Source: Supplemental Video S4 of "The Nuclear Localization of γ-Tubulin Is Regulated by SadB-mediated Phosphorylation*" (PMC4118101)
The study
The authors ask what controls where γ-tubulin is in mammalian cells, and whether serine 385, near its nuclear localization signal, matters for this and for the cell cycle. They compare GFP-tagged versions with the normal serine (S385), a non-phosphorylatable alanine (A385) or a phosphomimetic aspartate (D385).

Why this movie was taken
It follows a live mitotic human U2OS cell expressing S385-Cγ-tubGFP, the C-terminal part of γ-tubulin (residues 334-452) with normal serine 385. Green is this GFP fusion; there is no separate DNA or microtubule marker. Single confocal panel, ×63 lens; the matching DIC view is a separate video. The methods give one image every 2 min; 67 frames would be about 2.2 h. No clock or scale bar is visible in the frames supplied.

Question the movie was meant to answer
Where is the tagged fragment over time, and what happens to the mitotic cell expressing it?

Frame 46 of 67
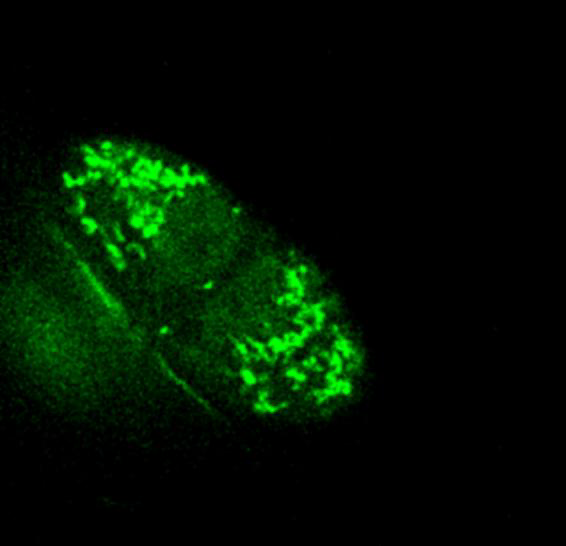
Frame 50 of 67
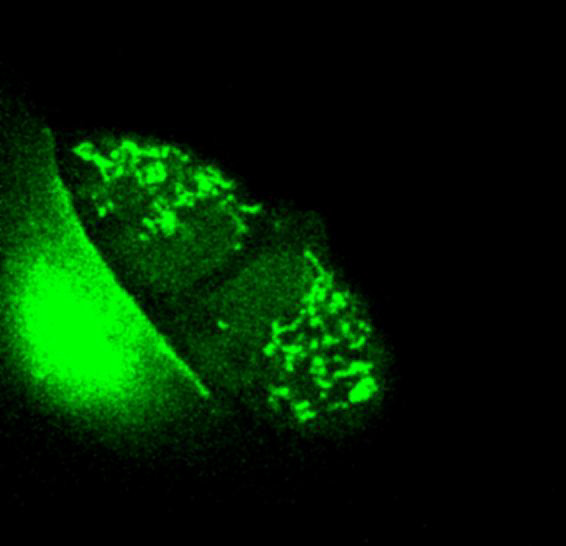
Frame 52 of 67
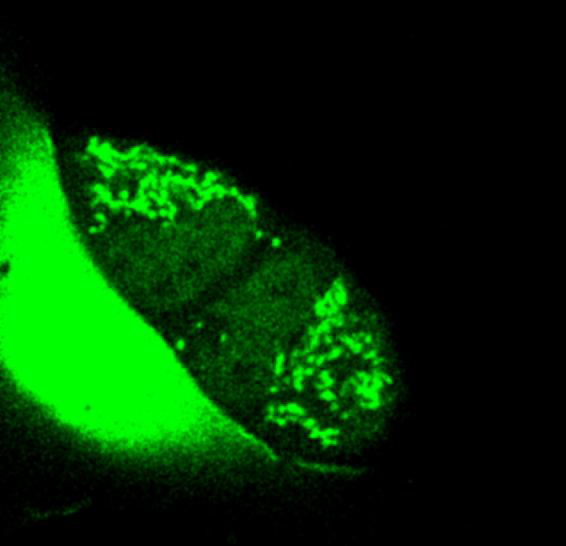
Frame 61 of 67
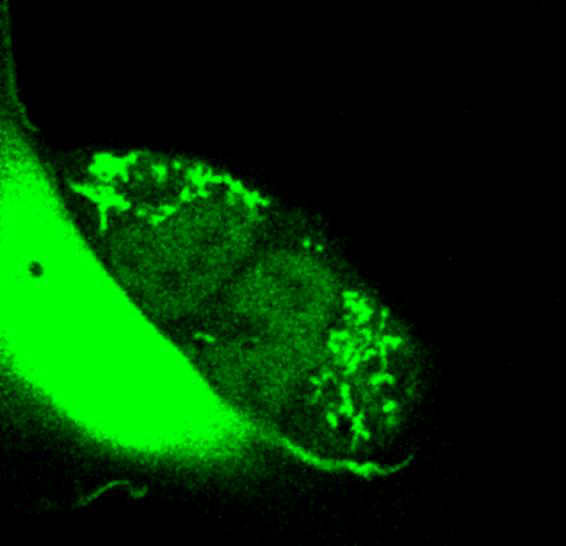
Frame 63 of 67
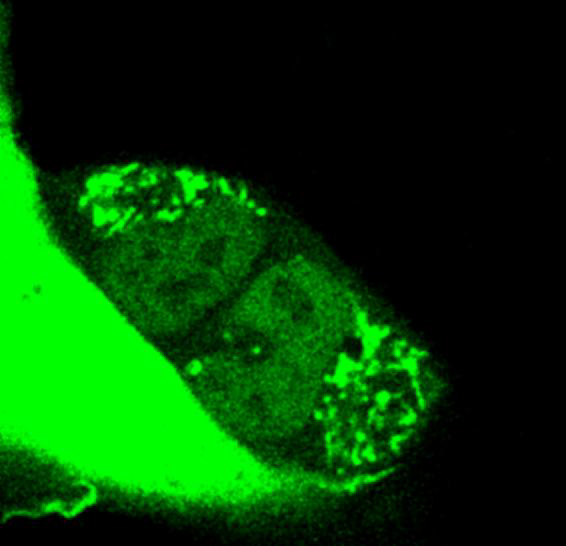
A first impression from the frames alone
A pair of compact fragment foci stays at the bridge-side end of the contact after the threads leave. Seen: after the threads leave the contact, isolated dots remain there. Two keep nearly the same places across frames 44-46. From frame 52 to 65 a pair is repeatedly present, one near the neighbour's border and one deeper toward the nuclear pocket. The outer one looks ring-like in frames 57 and 63. At frame 61 a short rod is seen, and at 67 clumped dots. Inference: such persistence in one place differs from the fast-remodelling outer threads. The last connection between the daughters after furrowing also lay on this flank (frames 14-21), so a midbody remnant (a ring at the old bridge) or centrosomes moved toward the bridge are possible. Earlier notes treated each spot singly and favoured mitochondria, which remains the simplest reading.

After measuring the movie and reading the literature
Small green dots linger between newly divided cells
In one human cell filmed after division, small green spots of a γ-tubulin fragment stayed in an organelle-filled notch beside one new nucleus; similar spots sat at the other end of the contact, so small mitochondria are a likelier explanation than a leftover of the division bridge, but no marker was filmed.

No marker of mitochondria, centrosomes or midbodies was filmed, and there is one cell in one plane, so identity is untested. What follows ranks readings.

After division the bright fragment threads collect at the outer ends of the two daughters. The first reader saw compact foci left near the old bridge side of their contact. They are real: with one fixed threshold the pocket focus is found in 12 of 14 frames (52-65) and the outer focus in 11 of 14. They are not one lasting pair. A dot in 44-46 has no link to later dots. Later there are one to five foci, with three in the pocket in 60, rods in 61 and 66 and a clump in 67. The 'ring' is a doublet or a solid body.

Nor are such foci special to the bridge side: compact dots of the same size lie at the far end of the contact in 10 of 14 frames, 7 of them at least as bright as the brightest pocket focus but for a few DoG units.

The paired DIC movie shows a nuclear indentation packed with granular organelles, which line that side from about frame 24-26. The pocket focus keeps its place relative to the nucleus. Its persistence may therefore reflect the pocket. DIC also shows a refractile body from frame 52, a tempting midbody; but similar droplets were present in the metaphase cell, and the outer focus lies 7-28 px from it.

Best reading, about 60%: small mitochondria. This rests on the foci's look and on a later paper of the same group, where nearly the same fragment overlaps MitoTracker in U2OS. The strongest rival, about 25% for the deep focus, is a centrosome. For it: compactness, stable position, centrosomal fragment in fixed NIH3T3, and a fixed interphase cell in Fig. 8B with a bright spot at a nuclear notch. Against it: 0 of 9 metaphase frames has a comparable focus in the searched central area, where injected spots of amplitude 80 were recovered 97-100% of the time. That test misses dim spots (5-18% recovered at amplitude 40), hidden areas and other planes. Multiplying dots also count against it. Centrioles do visit the bridge in some cell lines. In 62-65 the outer body may belong to the saturated neighbour.

The source says only that such cells divided normally, and no figure opened shows these foci. Centrin plus a mitochondrial dye in z-stacks would decide.

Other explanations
1. Centrosome, for the deep pocket focus only: about 25%. For: compact, long-lived, in an organelle-filled indentation; Fig. 7B arrows mark centrosomes with CγTub in NIH3T3; Fig. 8B spot at a notch. Against: 0 of 9 metaphase frames has an isolated focus in the clear central area (maximum DoG 16-21), where injected spots of amplitude 80 were found 97-100% of the time and the pocket focus has fitted amplitude 107-218. Limits: injected amplitude 40 was found in only 5-18%; 5-13% of the area was hidden by threads; only 70 px around the cell centre was searched; one plane. A dim or out-of-plane pole is not excluded, nor is recruitment after mitosis. Three dots in 60 and a clump in 67 also count against.
2. Midbody remnant, for the outer focus: about 8%. For: on the flank of the last connection, and a refractile body of similar size is there in DIC from frame 52. Against: similar refractile droplets in the metaphase cell; the GFP focus is 7-28 px away and 24-29 px in 63-65; no true ring.
3. Fragment or vesicle of the saturated neighbour, for the outer body in 62-65: about 30%. Larger, saturated, next to its border; not separable without z.
4. Non-mitochondrial aggregate or vesicle in the pocket: about 10%; cannot be tested here.
5. Noise or compression: excluded by contrast and repetition. Focus change: not supported as the cause of the gaps.
The percentages refer to different foci and need not sum to 100.

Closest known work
PMC6123723 (opened by passages), nearest: same group, U2OS, fragment 334-449 overlaps mitochondria. Left as new: only that small foci of this fragment remain in a nuclear pocket at a post-mitotic contact, in one cell.
PMC2893098 (opened by passages): centrioles may travel along the nuclear envelope to the bridge (8 of 16 HeLa), cell-line dependent; centrin marker, no U2OS.
PMC4118101 (source, opened by passages and figures): fragment at NIH3T3 centrosomes and in compact interphase spots.
PMC6174351 (abstract only): midbody inheritance or engulfment.

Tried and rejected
Linking 42-46 to 52-67: gap in 47-51. Ring: doublet or solid body. Identity of outer GFP focus and DIC refractile body: 7-28 px apart; weak test, as registration fits ranged from -40 to -60 px in x and the body was picked automatically. Bridge-side specificity: failed. Focus change as cause of gaps: threads stay sharp in 56 and 61. First metaphase test was spoiled by threads; repeated with threads masked and spots injected. S2 as control: too diffuse, peaks include edges and debris. Searches on Golgi inheritance and γ-tubulin at the midbody gave no close match. Correction to my first draft: outer focus is also absent in 59, and the far-end count is 10 of 14 compact, not 'about 11 of 12'.

